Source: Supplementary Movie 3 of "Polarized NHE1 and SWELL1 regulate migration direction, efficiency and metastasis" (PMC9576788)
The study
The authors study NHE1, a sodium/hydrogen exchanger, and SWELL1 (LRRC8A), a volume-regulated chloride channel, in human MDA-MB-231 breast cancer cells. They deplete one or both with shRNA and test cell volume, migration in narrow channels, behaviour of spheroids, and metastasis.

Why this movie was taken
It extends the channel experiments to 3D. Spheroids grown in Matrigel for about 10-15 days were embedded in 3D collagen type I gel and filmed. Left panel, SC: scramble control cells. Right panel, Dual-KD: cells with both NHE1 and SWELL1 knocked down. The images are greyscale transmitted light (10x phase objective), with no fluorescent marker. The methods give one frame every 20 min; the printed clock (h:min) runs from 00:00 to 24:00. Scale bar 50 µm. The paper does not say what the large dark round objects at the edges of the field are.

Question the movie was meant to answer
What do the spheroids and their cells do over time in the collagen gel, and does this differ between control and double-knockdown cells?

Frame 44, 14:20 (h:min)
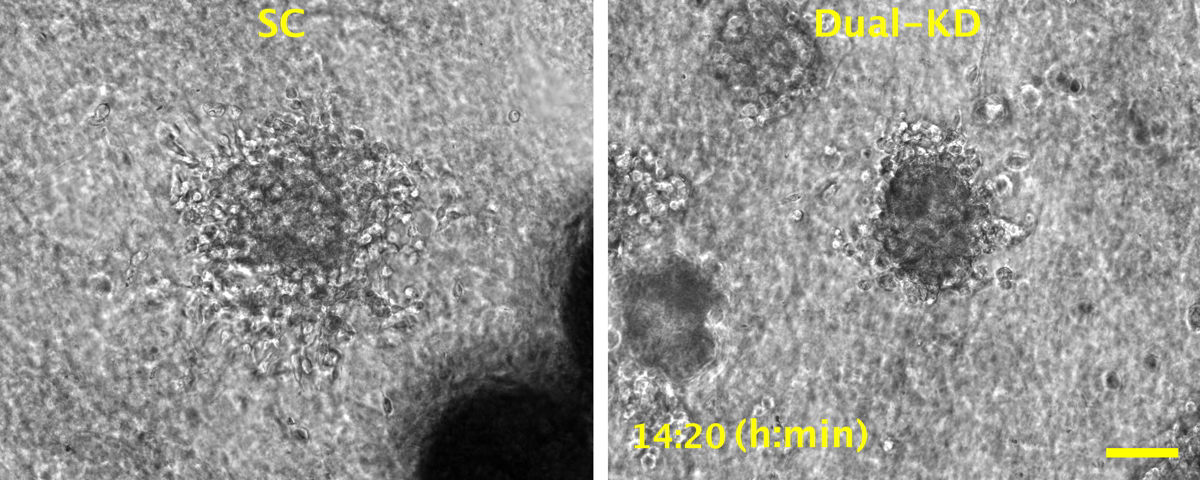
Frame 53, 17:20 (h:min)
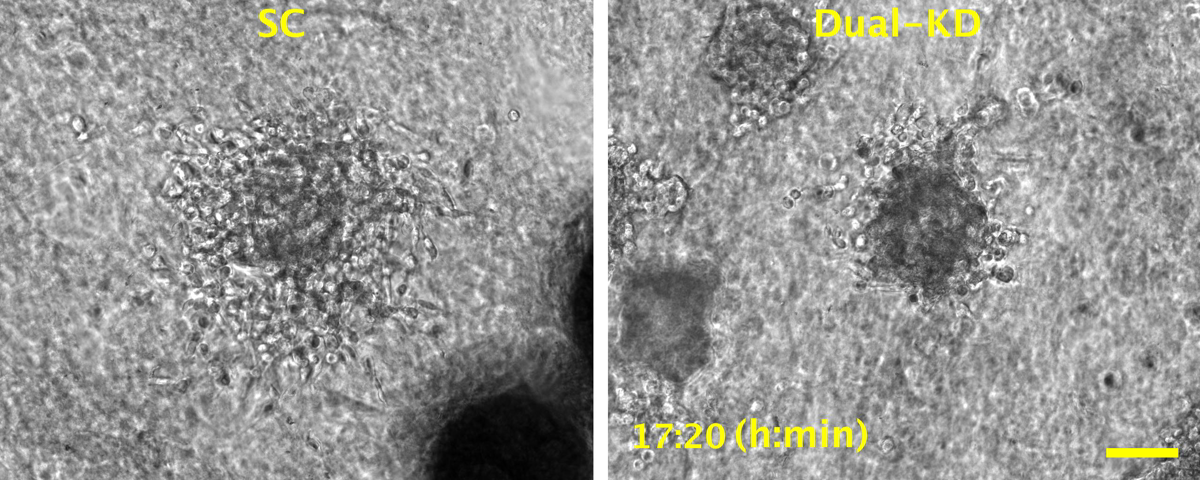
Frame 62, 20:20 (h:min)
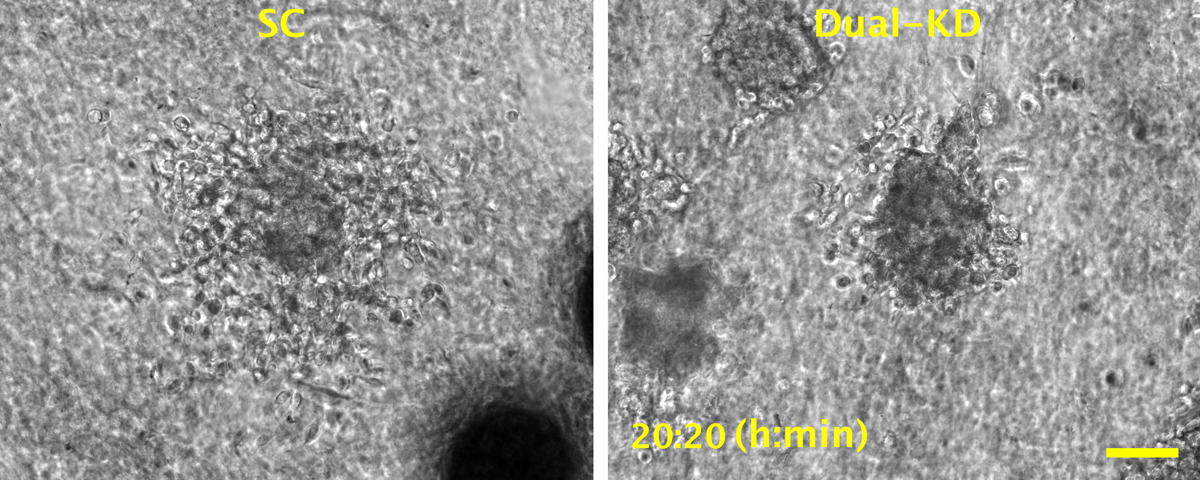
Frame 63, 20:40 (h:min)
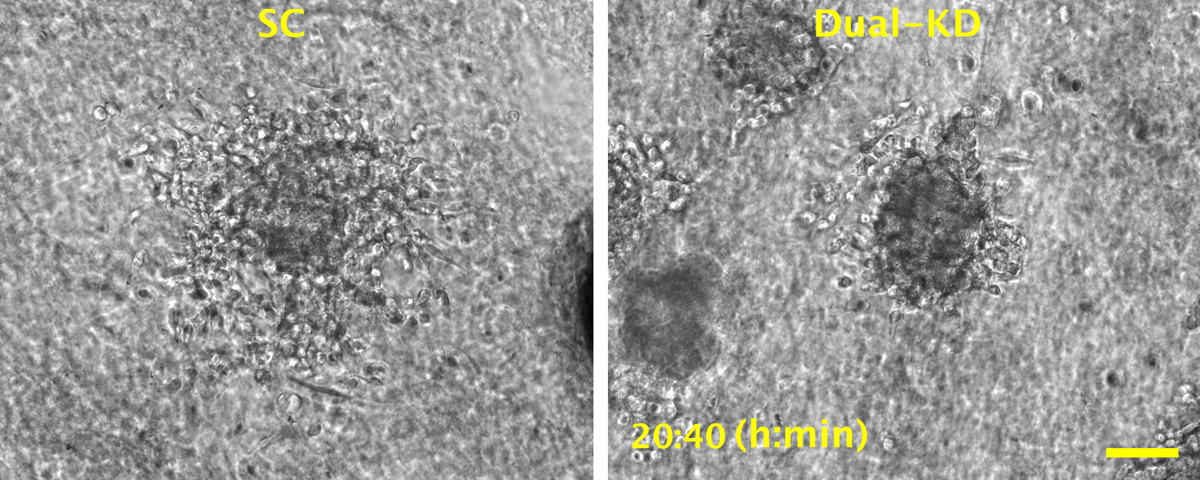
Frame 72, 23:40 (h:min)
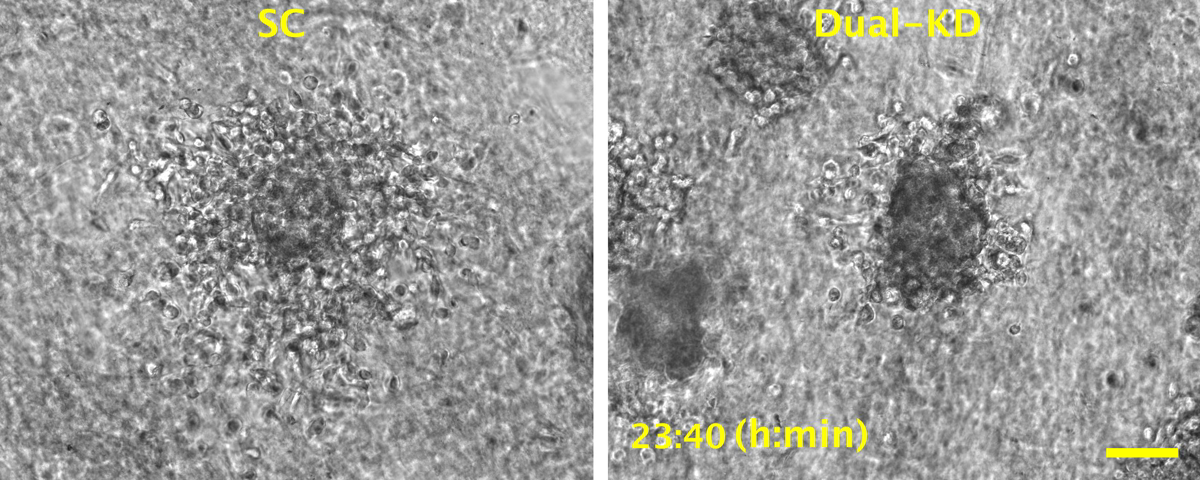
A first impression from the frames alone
Knockdown lobe fills up behind an outer limit that stays in one place for about ten hours. At 14:20 a pointed wedge of knockdown cells reaches roughly 30 µm beyond the core. From then to 24:00 the outermost edge of this group stays within a few µm of the same line. Behind it, cells accumulate, the wedge rounds up into a lobe, and the gaps fill. A granular cell parked at the lower right from about 08:40 is taken into the lobe around 19:40 without moving outward itself. Cells that merely propel weakly should give a ragged, slowly drifting front. A fixed limit that fills from behind looks more like cells held by an interface. Spheroids were grown in Matrigel before embedding, so a residual Matrigel or basement-membrane shell, or a pocket between spheroid and collagen, is a plausible but unseen barrier. If so, the knockdown defect may lie partly in crossing an interface, not only in travelling through collagen. The one cell that escapes after 21:00 leaves elsewhere, at the lower-right rim.

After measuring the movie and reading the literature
Knockdown cells fill in behind a stalled edge
On one side of a single double-knockdown spheroid, the outermost cells stop about 25-30 µm from the dense core while others fill in behind them for ten hours; the edge is steadier than weak random wandering predicts, but no barrier can be seen and a thin one cannot be excluded.

What is missing comes first: there is no stain, no depth information and no second gel movie, and this is one lobe in one double-knockdown spheroid. No measurement here can prove or exclude a thin barrier.

The lobe is real. Its farthest edge lies about 70 µm from the spheroid centre at frame 41, 69 at frame 61 and 74 at frame 73, after drift correction. The wedge and its neighbour merge between about frames 44 and 64, and the granular cell stays nearly still. The plateau begins earlier than the reader said, near 05:20-06:40 in one direction. The one escaping cell leaves from the lower edge of this lobe, at about 10 µm/h, not from a distant place.

Is the lobe special? Two measures disagree. With the image-contrast front, 4-5 of 8 lobe directions are stationary, against 8/35, 4/23 and 3/17 elsewhere on the knockdown rim at three thresholds and 1/38, 0/48 and 0/45 in control. With the noisier texture-persistence front the counts are 2/8, 13/64 and 2/72. Both say the knockdown rim is more static than the control rim; only the first says the lobe stands out.

I first argued that weak wandering explains it. A simulation went against that: walkers with the paper's knockdown displacement give such a stationary edge in only 2-3% of trials, and 13% if slower. The reader was right that weak random motion should drift more. The leading cells have to stop.

What stops them is untested. A pocket or shell that weakens the gel texture by a quarter or more would have been detected at the stopping line, and was not; at 15° the ratio is 0.78, just below the open-gel range of 0.79-1.21, and a 10% change would be missed. The gel ahead is not pushed outward, though displacements are near the drift error. Matrigel was dissolved and spheroids spun out before embedding.

The paper shows that knockdown cells already inside collagen average about 3.5 µm/h, with many nearly still. I therefore favour leading cells that halt in ordinary gel with others crowding behind them, at about 55%. A thin shell gets 20%, traction-compacted gel 13%.

A related study stained such a sheath around breast cancer spheroids and showed that small holes limit invasion. What would be new is a link between that barrier and ion transport. This movie does not show it; I give the barrier case 18%.

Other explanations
1. Thin Matrigel or basement-membrane shell (20%). For: 10-15 days in Matrigel; spheroids in dilute Matrigel assemble collagen IV/laminin sheaths; tips steadier than free walkers. Against: Matrigel depolymerised on ice and spheroids spun out; one cell leaves beside the lobe. A thin sheet is untested: transmitted light would not show it.

2. Fluid or soft pocket (7%). For: smooth area between wedge and granular cell from f30; smooth rounded patch above the lobe f66-73; texture ratio at 15° 0.78, just under the open-gel 5% limit; early 1-h persistence at r 80-96 px 0.84-0.88 v 0.91-0.93 further out. Against: a pocket that damps texture by 25% or more is excluded at 0-30° in f1-8; the late patch measures 17.7 against gel median 17.9. A space cleared by the cells themselves remains possible.

3. Gel compacted by cell traction (13%). For: radial streaks ahead of the lobe late on. Against: gel motion of 0.5-1.1 µm is not separable from residual drift. Displacement in f20-44 could not be measured (poor matches, 0.37-0.7).

4. Dying or rounded cells at the tip (5%). Rounded granular bodies; no viability marker.

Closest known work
Nearest: PMC9498339 (opened, passages): MDA-MB-231BO spheroids encapsulated using 5% Matrigel and embedded in collagen; little invasion while holes in the sheath are smaller than a cell. Same idea as the proposed barrier, directly stained; no ion-transport knockdown. What is left as new is only one unstained stalled lobe in one knockdown spheroid.
PMC9576788 (source, opened): same movie; slow spread plotted, no stalled lobe.
PMC13768457 (opened, passages): MDA-MB-231 spheroids in basement membrane extract; peripheral aggregates compact at the rim (9 of 29 spheroids) before invading. Similar look; no knockdown.
PMC2519089 (opened, passages): for ovarian cancer cells collagen I, not Matrigel, is the protease-dependent barrier. Weighs against leftover Matrigel; different cells.
PMC5304230 (opened, passages): melanoma spheroids in collagen; NHE1 overexpression lowers cell-cell adhesion. Another route to delayed release.
PMC10605924 (search abstract only): long protrusions through a basement membrane.

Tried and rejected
My first claim, that the lobe is no more stationary than the rest of the knockdown rim, holds for the persistence metric only; the contrast metric contradicts it, so it is narrowed. Simple weak wandering as a full explanation: rejected by simulation. Static-texture map: no step, with sensitivity limit now measured. Gel displacement: no outward bulge; f20-44 unusable. A front beyond 74 µm in 34 of 64 other knockdown directions is weak evidence against a round shell, because the centre is not equidistant from the core edge and neighbouring objects are included at the top.

